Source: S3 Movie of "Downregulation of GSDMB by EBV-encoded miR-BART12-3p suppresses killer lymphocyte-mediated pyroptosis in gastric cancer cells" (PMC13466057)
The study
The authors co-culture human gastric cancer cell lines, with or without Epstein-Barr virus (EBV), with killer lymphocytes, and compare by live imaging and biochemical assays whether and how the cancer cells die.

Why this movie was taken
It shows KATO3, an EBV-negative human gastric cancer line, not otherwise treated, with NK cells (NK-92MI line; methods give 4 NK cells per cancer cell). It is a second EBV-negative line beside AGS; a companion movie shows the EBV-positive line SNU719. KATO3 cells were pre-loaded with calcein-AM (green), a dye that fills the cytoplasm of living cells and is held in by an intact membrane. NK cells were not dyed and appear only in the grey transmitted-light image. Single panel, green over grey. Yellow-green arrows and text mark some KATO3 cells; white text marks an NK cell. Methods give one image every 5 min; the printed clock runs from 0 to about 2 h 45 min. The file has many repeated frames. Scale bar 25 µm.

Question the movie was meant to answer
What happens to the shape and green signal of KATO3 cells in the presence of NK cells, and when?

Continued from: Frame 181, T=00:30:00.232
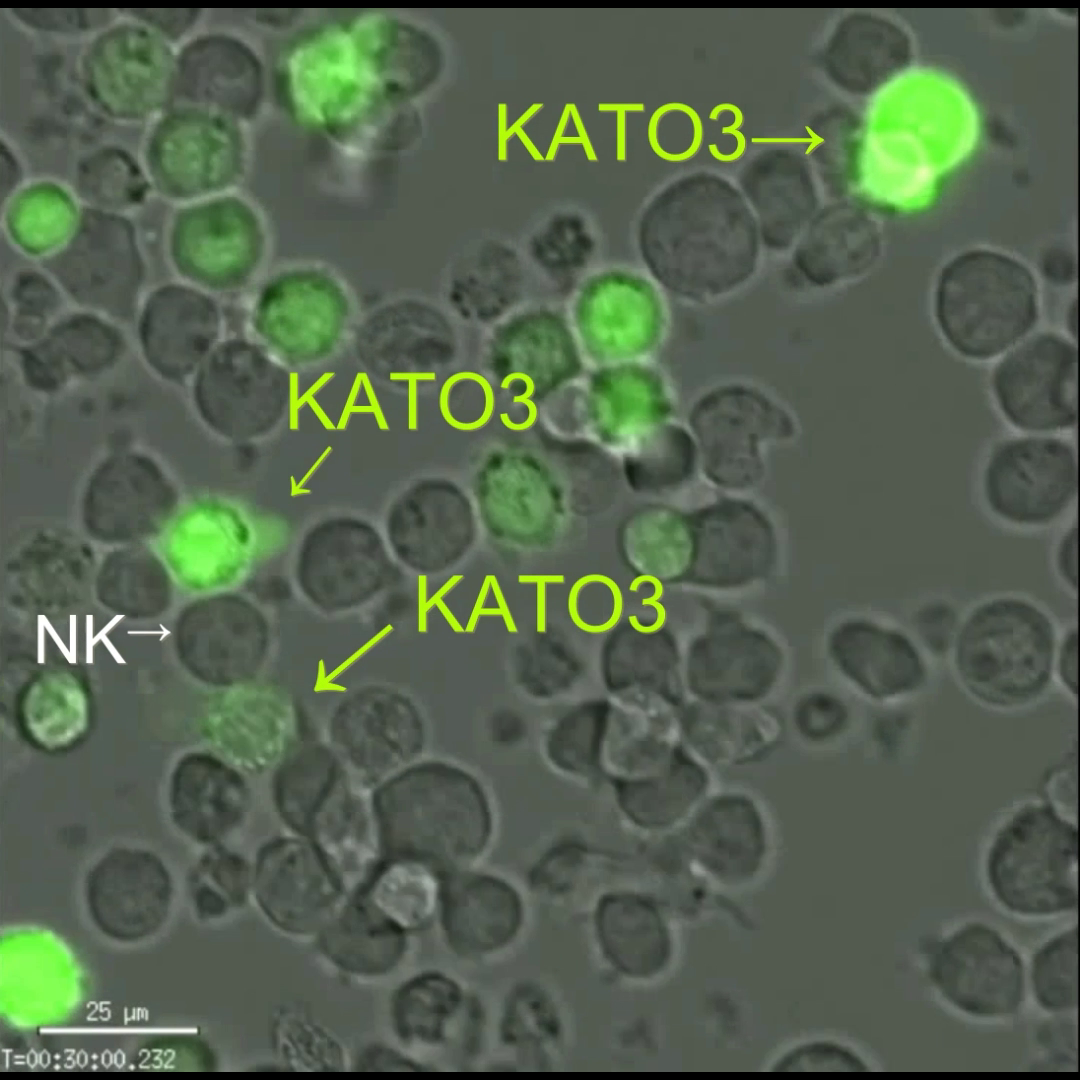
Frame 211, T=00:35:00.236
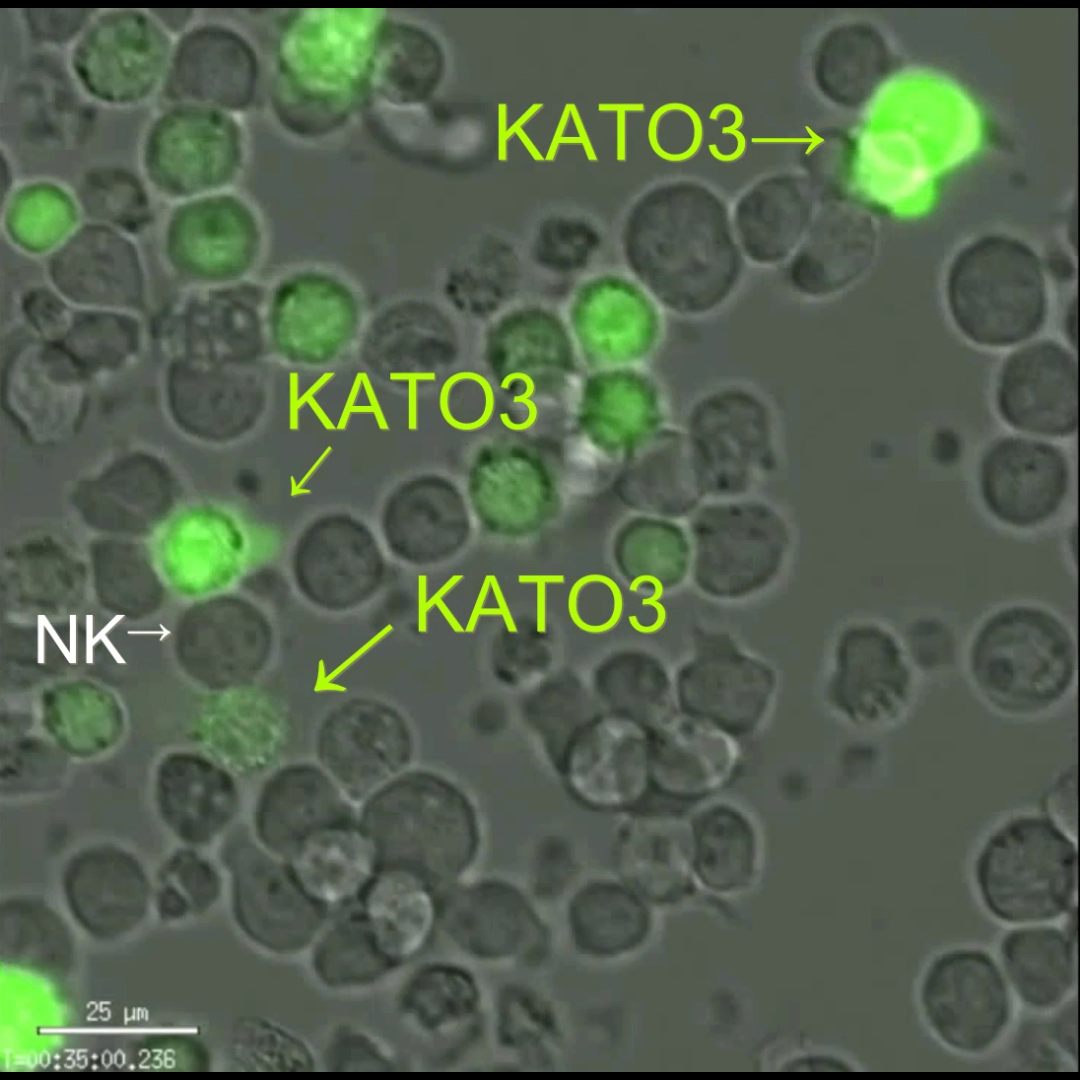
The lower arrowed KATO3 cell has settled into a late permeabilised state: most of its soluble calcein had already gone, and its dim, grainy remnant changes little over these five minutes. The body stays about 14 µm across, without condensing or fragmenting, and its emptied lobe persists as a faint disc. The remnant is probably dye trapped in organelles or bound to cell remains, although partial resealing could also slow the loss. The labelled NK cell still abuts it.

The joined pair is starting to bleb while staying bright. A small, calcein-filled lobe, first hinted at by 30 min, now bulges beside the smaller body, and the larger body has gained a blunt shoulder. Both lobes are as bright as the bodies, so they are probably filled with cytoplasm behind a sealed membrane.

The upper arrowed KATO3 cell still holds bright calcein 25 min after its projection appeared, so that shape change need not lead quickly to leakage.

Two of my suspicions weaken: the small KATO3 cell near the left edge has lost its dark rim and looks larger, suggesting focus rather than condensation, and the roughened cell in the central cluster is now smoother and still calcein-loaded, so spreading injury is not established.

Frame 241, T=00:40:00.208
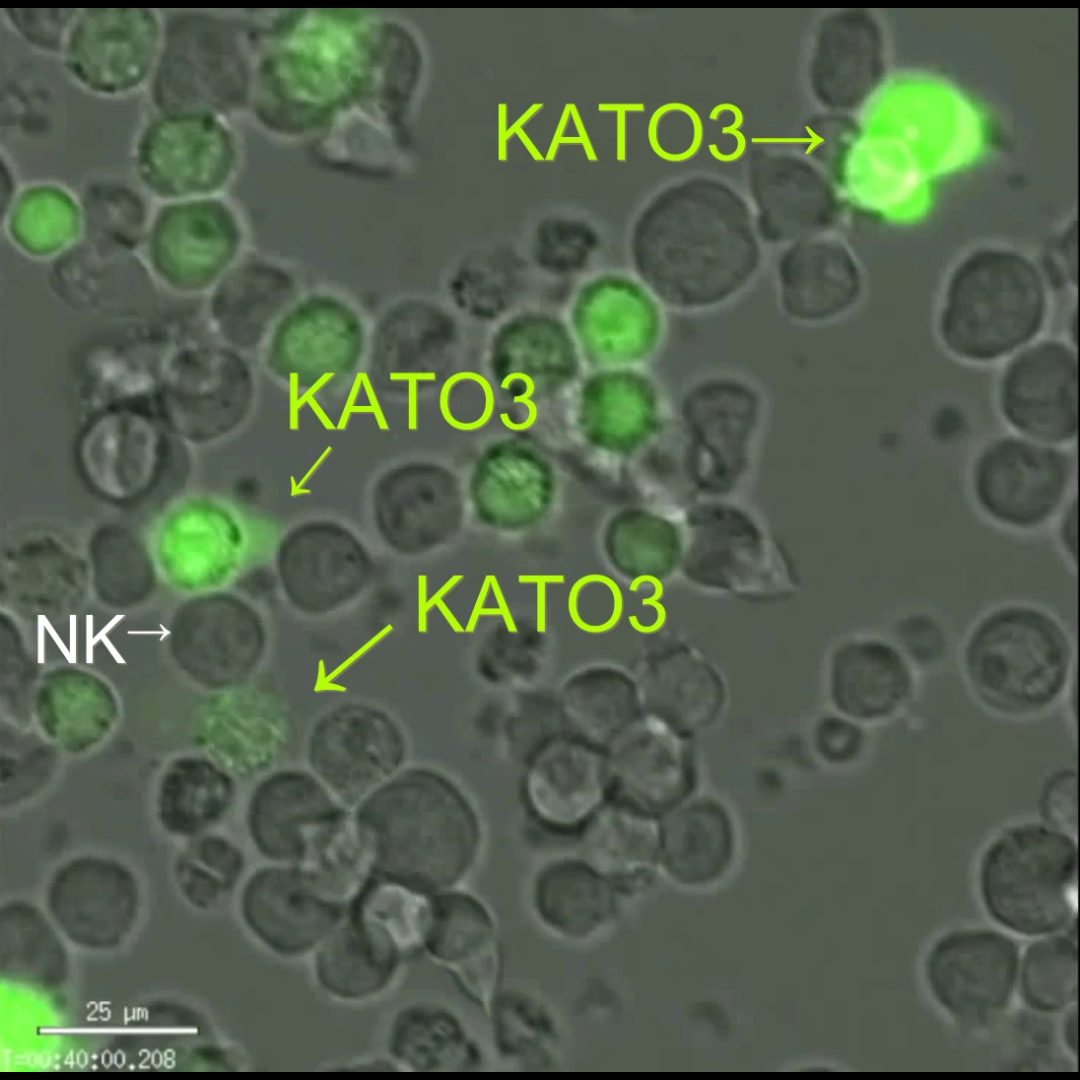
NK attack on the KATO3 population remains uneven: a second cell may now be losing its barrier. An unarrowed KATO3 cell among undyed cells at the upper edge has dropped within five minutes from very bright calcein to a dimmer, grainy signal, while the joined pair stays bright. This resembles the lower arrowed cell's early leakage, but the cell has also shifted, so a focus change remains possible; continued fading would support leakage.

The upper arrowed KATO3 cell keeps its bright body and projection, now 30 min old. An undyed cell beyond the projection has moved closer to its tip, whereas the one on its upper flank has moved away, so contacts turn over without visible leakage. The lower arrowed remnant stays grainy and full-sized, with the labelled NK cell still against it.

Other undyed cells, probably NK, have become teardrop-shaped with pointed ends, as polarised crawling lymphocytes do. The labelled NK cell's persistence therefore suggests adhesion or slow detachment rather than general immobility.

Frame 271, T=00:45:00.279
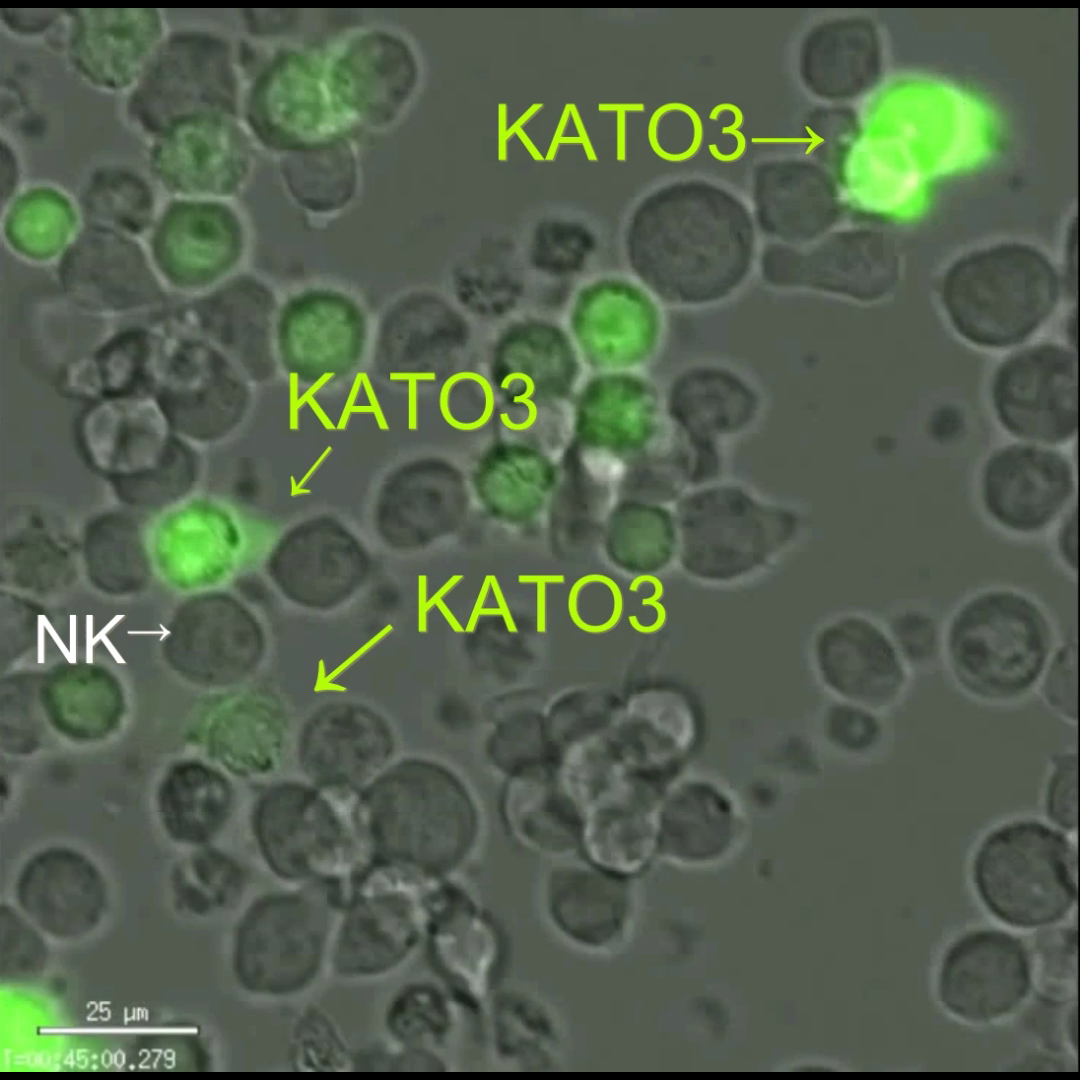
A second KATO3 cell is probably failing as a barrier: the unarrowed cell at the upper edge, which I flagged at 40 min, has dimmed further and stays grainy without obvious shrinkage. Continued fading favours calcein leakage over focus alone, although an undyed cell now overlaps its side and its position has shifted again. A KATO3 cell just below it has also turned speckled with a rough outline. The smooth KATO3 cell touching it remains sharp and dye-filled, so focus is a weaker explanation and early injury more likely.

In the joined pair, the shoulder on the larger body has grown into a blunt lobe on the side away from its undyed neighbours, while the small lobe beside the smaller body persists. Both stay bright, with no sign of rupture. Steady enlargement over ten minutes fits a swelling bleb better than a brief bleb that retracts. The upper arrowed cell keeps its dye and projection, and the lower remnant is little changed.

The undyed cells, probably NK, are still motile: one has stretched out below the joined pair, another has wedged between central KATO3 cells, and a group has piled together. NK-92 cells commonly clump in culture, so such crowding need not mark a target.

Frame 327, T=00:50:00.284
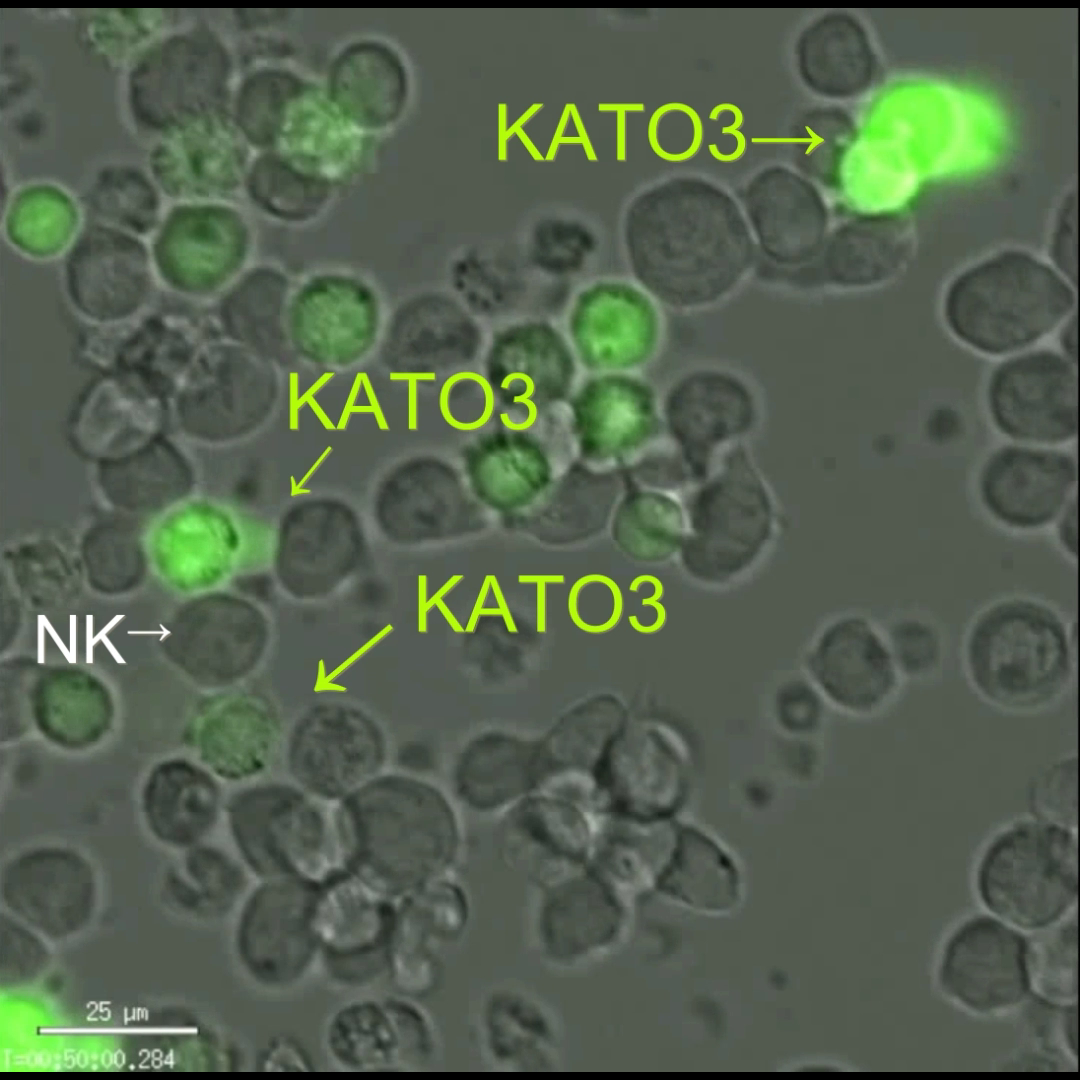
The joined KATO3 pair is developing a clearer bleb while its membrane stays sealed: the blunt point on the larger body has broadened into a rounded, dimmer lobe, and both bodies remain bright. The lower arrowed cell also formed a lobe before leaking, but the upper one has kept its dye for 40 min since its projection appeared, so a lobe does not predict when rupture will come.

The failing KATO3 cell at the upper edge is now a ragged, speckled patch among undyed cells, and the KATO3 cell below it is also more speckled and diffuse. Leakage with organelle-bound dye left behind is likely for the first; overlap and focus still cloud the second.

In the central cluster, a small KATO3 cell has turned paler as undyed cells, probably NK, pressed around it. This could be early leakage or a focus change. The large undyed pile has loosened and its cells have stretched apart, consistent with transient NK clumping. The lower remnant is little changed.

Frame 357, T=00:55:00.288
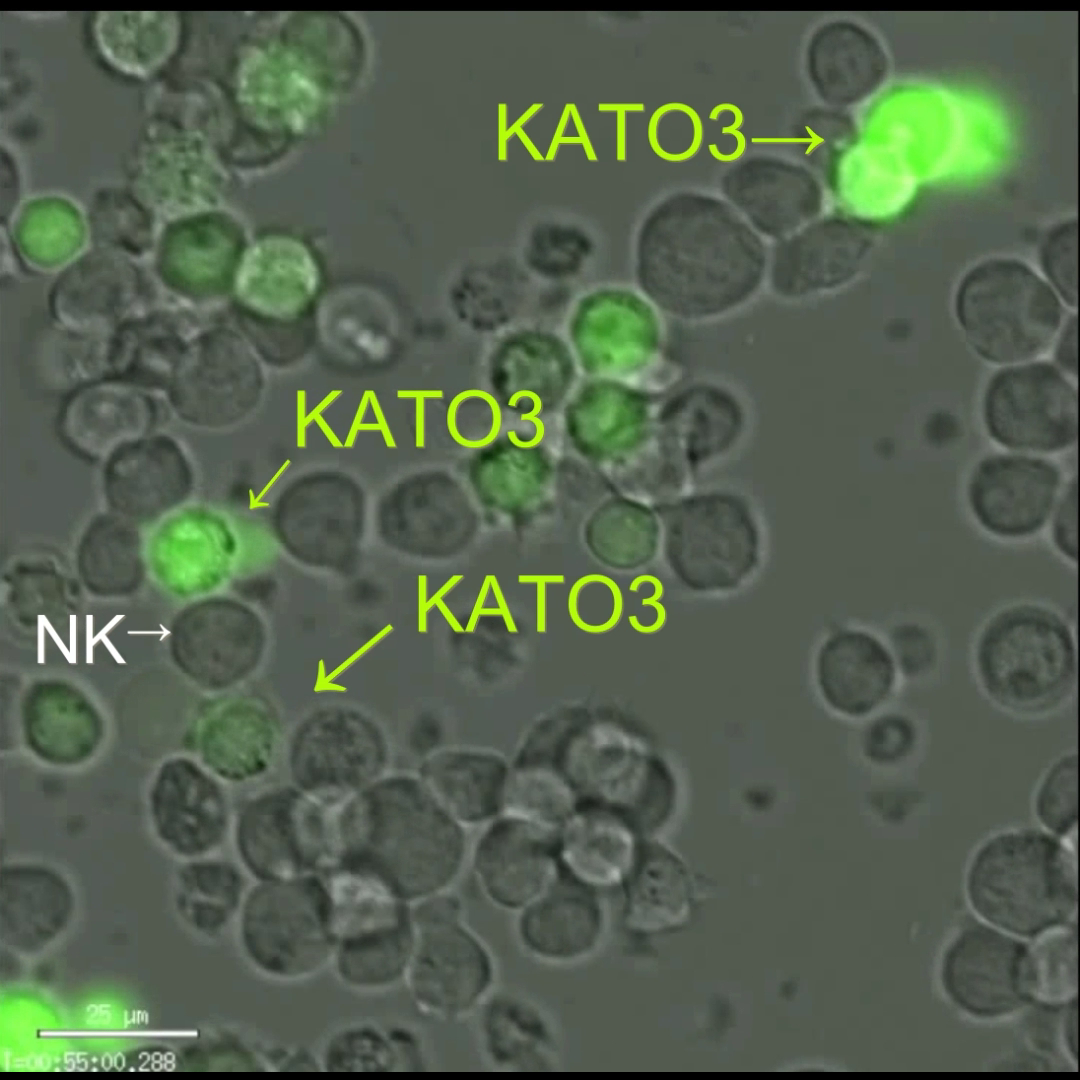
NK-exposed KATO3 cells keep swelling and failing. The cell just below the upper-edge patch is now ragged and speckled, like the other remnants; the smooth, dye-filled neighbour touching it is in focus, so lytic injury is likely. The joined pair's lobe has enlarged again and its margin is blurred, so this bleb has neither retracted nor ruptured.

Beside a very bright KATO3 cell in the lower left corner, a new round calcein-filled body has appeared; it could be a bleb from that cell or another cell rising into view. The lower arrowed remnant's emptied lobe now shows as a clear, smooth disc about 14 µm across, wider than the roughly 9 µm lobe at 15–20 min. Its membrane has therefore kept swelling after most dye had gone.

The upper arrowed cell keeps its dye and projection, now 45 min old. In the central cluster, the paler KATO3 cell remains smooth, which weakens my early-leakage reading; the cell above it bears short, pointed projections yet retains calcein. Another KATO3 cell has moved about 10 µm onto the smooth neighbour and looks paler, possibly because it sits higher. The undyed pile, presumably NK, has drawn back into a compact clump, so clumping is reversible.

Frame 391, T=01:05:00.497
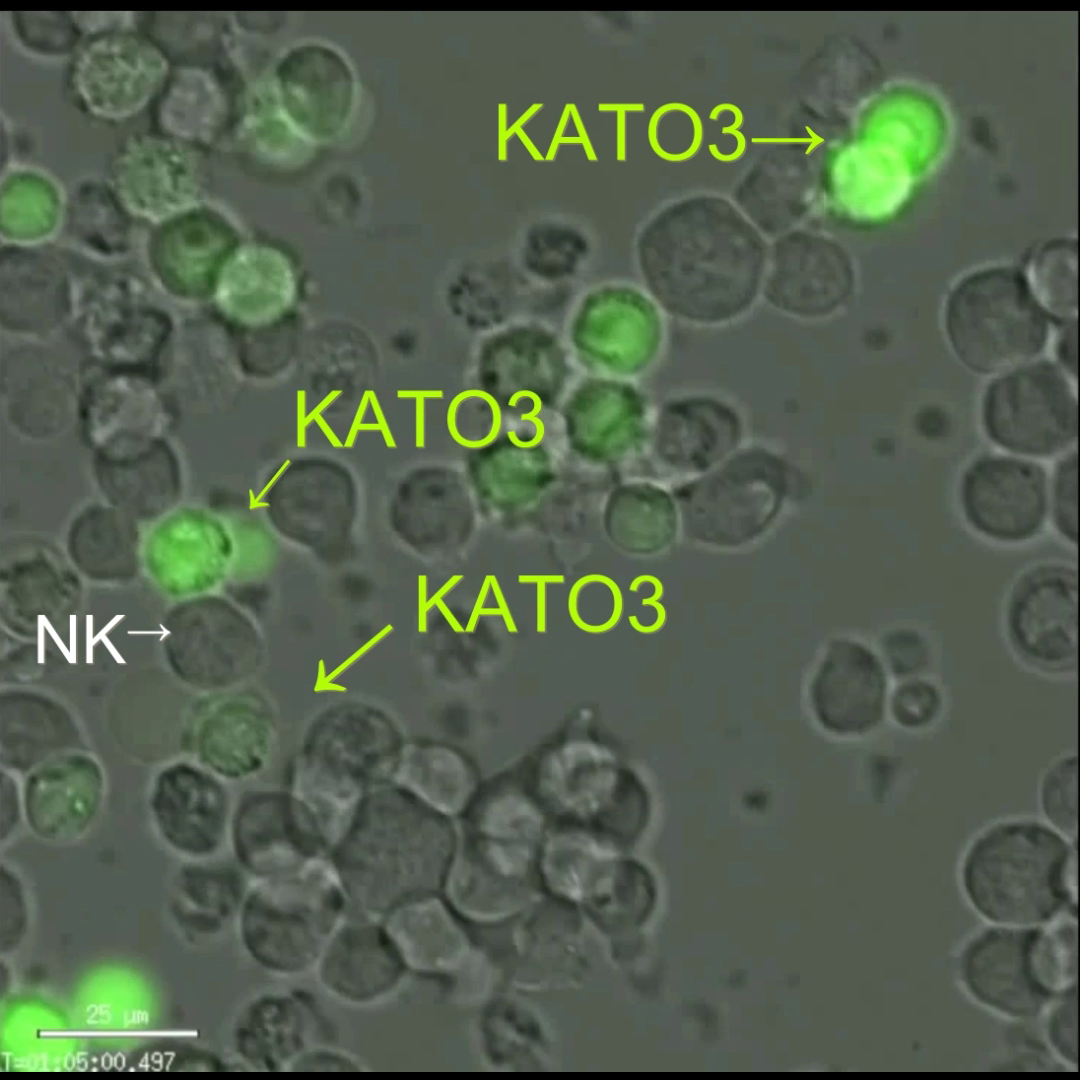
A KATO3 cell in the lower left corner is probably ballooning. The round calcein body beside it is about 12 µm across by 60 min, with a smooth outline and even dye, and touches the bright cell. This fits cytoplasm swelling into detached membrane, though a separate cell settling there is possible.

The joined pair lost its large lobe by 60 min, yet both bodies remain bright at 65 min. The lobe had been enlarging for about 20 min, so it may have burst and sealed at its neck, pinched off or retracted. Its former bearer, the larger body, is slightly dimmer than the smaller one by 65 min, so modest dye loss cannot be excluded.

In the upper arrowed cell, the tapered projection has rounded into a pale balloon between 60 and 65 min, while the body stays bright and knobbly. This resembles the lower cell shortly before it leaked; whether leakage follows is still open.

Near the left edge, a KATO3 cell that was smooth at 60 min has shifted about 9 µm and turned speckled beside an undyed cell, possibly NK. Its calcein has barely fallen, so a change in focus or surface is likelier than leakage. The lower arrowed remnant and its emptied balloon are stable.

